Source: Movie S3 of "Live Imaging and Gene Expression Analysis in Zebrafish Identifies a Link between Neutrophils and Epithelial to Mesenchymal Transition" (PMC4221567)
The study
The authors express RFP-tagged human HRas, either wild type or the oncogenic form V12, in scattered epidermal cells of zebrafish larvae using the krt4 promoter. They study the shape and gene expression of these cells and how innate immune cells behave around them.

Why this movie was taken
It is the wild-type HRas condition, the control for a matching HRasV12 movie. It shows epidermis in the trunk region of a living, anaesthetised 3.5 dpf mpx:GFP transgenic larva. Magenta: cells expressing RFP-HRas WT; expression is mosaic, so epidermal cells without the transgene are not labelled. Green: neutrophils (mpx:GFP). Spinning disk confocal, 63x water-immersion objective. The frames have a large main view with narrow strips above and to the right; these look like side views of the same volume, but the paper does not explain the layout. One frame every 2 min, 15 frames, printed clock 0 to 28 minutes. No scale is given for the movie.

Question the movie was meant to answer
How do neutrophils behave around epidermal cells expressing wild-type HRas over about half an hour?

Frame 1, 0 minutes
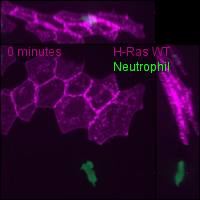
The larval skin at 3.5 dpf is a thin epithelium, known to have a superficial and a basal keratinocyte layer, patrolled by neutrophils that crawl through tissue by actin-driven protrusion. Ras is a lipid-anchored switch relaying growth signals; the wild-type protein cycles between GTP- and GDP-bound states, whereas V12 is locked mostly on. This control asks whether extra normal Ras, in otherwise healthy cells, is enough to draw neutrophils in.

The RFP-HRas cells form a cohesive patch of flat, polygonal keratinocytes, and the side views show them as a thin, tilted sheet with no obvious rounding or extrusion. HRas marks their membranes, strongest where two expressing cells meet and both contribute signal; inner spots are probably vesicles or surface folds. Fine spikes project from one free margin, where the patch probably borders unlabelled epidermis rather than a gap. Some outlines cross, suggesting overlapping cells.

One neutrophil lies outside the patch, separated from it by unlabelled tissue. Its elongated body, with a lobed end facing the patch and a tapered opposite end, suggests a polarised, migrating cell, but one frame cannot establish direction. Faint mpx:GFP at the field's edge may be a second neutrophil. No contact with the patch is visible yet.

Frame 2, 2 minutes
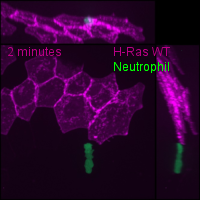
The neutrophil is migrating toward the HRas-WT patch, which settles its direction: the lobed end facing the keratinocytes was the front. In two minutes that front advanced by more than half a body length to just short of the patch's nearest corner, while the rear followed a little less far and lost its tapered tail. The cell is therefore longer and narrower, as expected when actin-driven protrusion at the front briefly outpaces myosin-driven retraction behind. Its knobbly, pinched outline may reflect small protrusions or squeezing through confined tissue.

In the side view the neutrophil lies at nearly the same depth as the patch edge, so an encounter is plausible, though contact is not yet clear. One approach cannot separate attraction to these cells from ordinary patrolling.

The keratinocytes keep their junctions and flat shapes, with no sign of responding. The faint mpx:GFP at the field's edge is gone, so if it was a second neutrophil, it has probably left the imaged volume.

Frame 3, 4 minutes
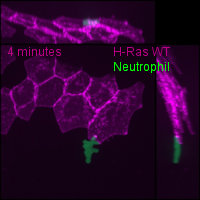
The neutrophil has reached the HRas-WT patch and is probably probing it. Its single front has split into several blunt arms, and one now overlaps the nearest corner of the closest keratinocyte. The side view puts this arm at the sheet's edge at matching depth, which supports contact, although it cannot show whether the arm lies over, under or against the cell.

The neutrophil's front advanced less than in the previous interval, while its rear drew in to a narrow stub, shortening the cell. Actin assembly has probably shifted from one dominant front to several competing ones as rear contraction continues. Neutrophils elsewhere often branch like this when they meet an obstacle or choose a new path, so this need not mean recognition of HRas.

The keratinocyte keeps its outline and junctions. The bright HRas spot beneath the arm was there before the neutrophil arrived, so contact did not induce it.

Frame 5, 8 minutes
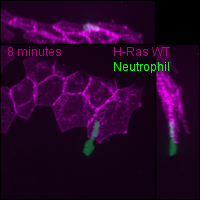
The neutrophil has committed to one direction: the arm that touched the HRas-WT keratinocyte has become its leading front, and the competing arms have been withdrawn. By 6 minutes this arm had pushed well across the cell's corner, and it then advanced more slowly. Front signalling has probably concentrated actin assembly there while suppressing it elsewhere.

The bulk of the neutrophil remains outside the patch, joined to the arm by a narrow neck near the keratinocyte's edge. Its rear has crept forward only slightly, so the cell is stretching rather than moving through. The neck suggests squeezing into a tight space. The side view shows the arm running along one face of the tilted sheet, probably between layers, but not clearly whether above or below the keratinocyte.

The contacted keratinocyte keeps its outline and junctions, with no visible engulfment or damage. Its bright HRas spot, however, has dimmed by about a third where the arm passes over or under it. The arm may be flattening or displacing a surface fold or vesicle, although the spot could also be changing by itself. The patch's far margin fades as the sheet drifts out of the imaged depth, so this is not retraction. Contact is now sustained, but specific attraction to HRas remains unproven.

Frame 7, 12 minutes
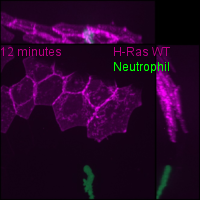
The neutrophil has broken off contact and reversed, so it treats this HRas-WT keratinocyte as something to probe and leave. By 10 minutes it had withdrawn its whole arm and lay entirely outside the patch, more than half a body length from the nearest keratinocyte. By 12 minutes it stretches further away, its far end cut off by the field's edge and the limit of the imaged depth. The commitment I described at 8 minutes was therefore only transient.

Reversal requires actin assembly to be rebuilt at a new front while the old one is pulled in, probably by myosin. The three-armed shape at 10 minutes fits this repolarisation, and by 12 minutes the cell is elongated again, with a blunt rear toward the patch. In the side views it also changes depth as it leaves, either moving to another tissue level or following the curved flank.

The keratinocyte keeps its corner, outline and junctions, and no mpx:GFP remains on it. Its bright HRas spot at the contact site is gone, having faded more than comparable spots elsewhere that stayed in view. Contact may have displaced or dispersed this bit of membrane, but one spot cannot exclude coincidence, and no HRas signal is visible in the departing neutrophil. One brief visit argues against strong retention by wild-type HRas, but cannot exclude weak attraction.

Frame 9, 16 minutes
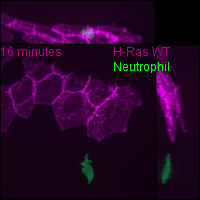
The neutrophil has reversed a second time and is heading back toward the HRas-WT patch, so my "probe and leave" reading at 12 minutes was premature. Its retreat had slowed by 14 minutes: the blunt rear drew back only slightly, while the far end spread sideways at the field's edge, probably as competing protrusions, although part of it lay beyond the imaged volume. By 16 minutes that end has pulled back into view as a smooth taper, and the end facing the patch carries thin, ragged branches. These are probably new actin-driven protrusions, with myosin drawing in the former front.

The whole cell is now visible, shorter and broader, and the side view shows its leading tip rising back toward the depth of the patch edge. A gap of just over half a body length remains, so contact has not resumed.

The keratinocytes keep their junctions and shapes. Returning could reflect a weak cue from the patch, but back-and-forth searching along a shared tissue path would look the same.

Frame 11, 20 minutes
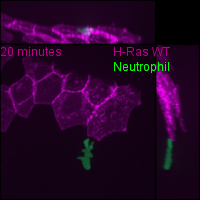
The neutrophil has completed its return and now sits at the same corner of the HRas-WT patch it probed earlier. Front and rear advanced together to 18 minutes, then both slowed, the rear more, so the cell lengthened slightly on arrival. The former tapered end is now a smooth, rounded rear, as expected once myosin contraction settles there and actin assembly takes over the opposite side.

Its front has forked into a broad arm and a thinner, ragged one, with more branches along its flanks. It is probably testing several routes between tightly packed cells, as at its first arrival. The side views show the body flattening and rising to the depth of the patch edge, but its tip only abuts the keratinocyte, so touching is likely but unproven.

The keratinocyte keeps its outline and junctions. Its HRas-marked curved lines rearrange slightly, probably as actin-supported microridges, also away from the neutrophil. A second approach makes weak attraction more plausible, but a shared path remains equally possible.

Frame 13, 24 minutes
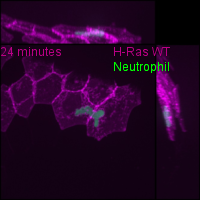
The neutrophil has now moved wholly into the HRas-WT patch, going beyond its first, partial visit. By 22 minutes its front had pushed well across the corner keratinocyte and split into three short arms, while its rear trailed outside behind a narrow waist near the cell's edge. By 24 minutes the rear had caught up, probably pulled through by myosin contraction.

Instead of continuing straight, the neutrophil has turned and straddles the junction between two labelled keratinocytes. A long arm crosses the neighbour and a blunt lobe stays over the first cell; the short stalk pointing back outward is probably the rear. The side views place it flat against or within the sheet, consistent with crawling between epithelial layers.

The junction runs unbroken past the neutrophil, and neither keratinocyte rounds up or detaches. HRas-marked surface lines shift nearby, but they did so earlier without contact. Repeated, deeper entry makes interaction with wild-type cells clear, though not attraction by HRas.

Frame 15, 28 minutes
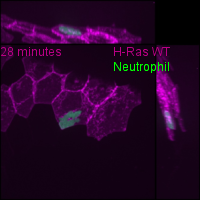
The neutrophil has crossed the junction completely, leaving the first HRas-WT keratinocyte for its neighbour. By 26 minutes the long arm had become the leading side, spreading into ragged branches, while the lobe and stalk had been drawn across into a taper, probably by myosin contraction, making the cell more compact. In the next two minutes its overall displacement fell to about a fifth as its front filled the neighbour's outer corner.

There its blunt front matches the keratinocyte's outline instead of spilling past it. The neutrophil may be confined against this cell's face, but the border with unlabelled epidermis cannot be a general barrier, because it crossed that kind of border at the first keratinocyte. The match appears only in this last frame, so it could also be a brief pause. The side views place it within the sheet's profile, though not resolving its exact layer. Short fingers facing back toward the junction could be trailing membrane or new protrusions.

Both keratinocytes keep their shapes and the crossed junction is intact, so passage left no visible damage. Over 28 minutes, one neutrophil left, returned and explored two wild-type cells. Such contact therefore does not require oncogenic HRas, but one neutrophil cannot show whether wild-type HRas attracts it.

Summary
Neutrophils patrol larval skin by pushing out an actin-driven front and contracting their rear. Here one neutrophil explored a cohesive sheet of keratinocytes expressing HRas-WT. It approached from unlabelled tissue at 0–2 minutes and overlapped the patch's nearest corner at 4 minutes, splitting its front into several arms. By 8 minutes one arm extended over the corner keratinocyte while the cell body stayed outside. It withdrew by 10 minutes, reached the field's edge at 12, then reversed again and was back at the same corner by 20. This time it went fully in: it straddled the junction between two labelled keratinocytes at 24 minutes, and by 28 had slowed at the neighbour's outer corner. Its changing arms suggest repeated switching between competing fronts. The side views place it along or within the sheet, probably between epithelial layers. The keratinocytes stayed flat and joined throughout, with no visible rounding, extrusion or engulfment; the one local change at a contact site was a bright HRas spot that faded between 4 and 10 minutes.

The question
The movie answers this partly. Around these HRas-WT cells, one neutrophil was motile and exploratory: it made contact (4–8 minutes), left (10–12), returned (16–20), then moved across two expressing cells (22–28), without visible damage to them. It did not settle on the first keratinocyte, and the movie ends too soon to show whether it would stay with the second. Contact lasting several minutes therefore does not require oncogenic HRas. In the matched V12 movie several neutrophils crowd around a few rounded or irregular labelled cells, and one appears to stay on the same cell from 4 to 28 minutes, so number and persistence differ more clearly than contact itself. Brief contact alone is a poor test: around small V12-Ras clones in larval skin, early leukocyte contacts also averaged only about 4 minutes (PMC3001901). One movie of each kind cannot show whether wild-type HRas attracts neutrophils, because the return could reflect a weak cue or a shared tissue path. It would take many neutrophils, with larvae lacking the HRas transgene as a baseline, to decide.

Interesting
1. The neutrophil reached the same corner twice (4 and 20 minutes). A tissue path, a local cue or its own remembered direction could guide it. The repeat is clear, its cause unknown. Labelling all membranes and tracking many neutrophils, with and without HRas, would test this.

2. A bright HRas spot in the corner keratinocyte dimmed as the neutrophil's arm passed it (4–8 minutes) and was gone by 10, fading more than other spots that stayed in view. The arm may have flattened or displaced a membrane fold or vesicle, or taken up a fragment, though no HRas signal was seen in the departing cell. I am confident it faded, but not that contact caused it. Faster imaging of many contacts with a neutral membrane marker would test this.

3. HRas-marked spots and curved lines rearrange in the keratinocytes between 0 and 28 minutes, also away from the neutrophil. They are probably remodelling microridges, which elsewhere bend, break and rejoin within minutes in larval trunk skin (PMC4309568), although drift in depth could contribute. I am fairly sure they change, but not that HRas drives it. An actin reporter with a neutral membrane marker, compared with and without HRas, would test this.

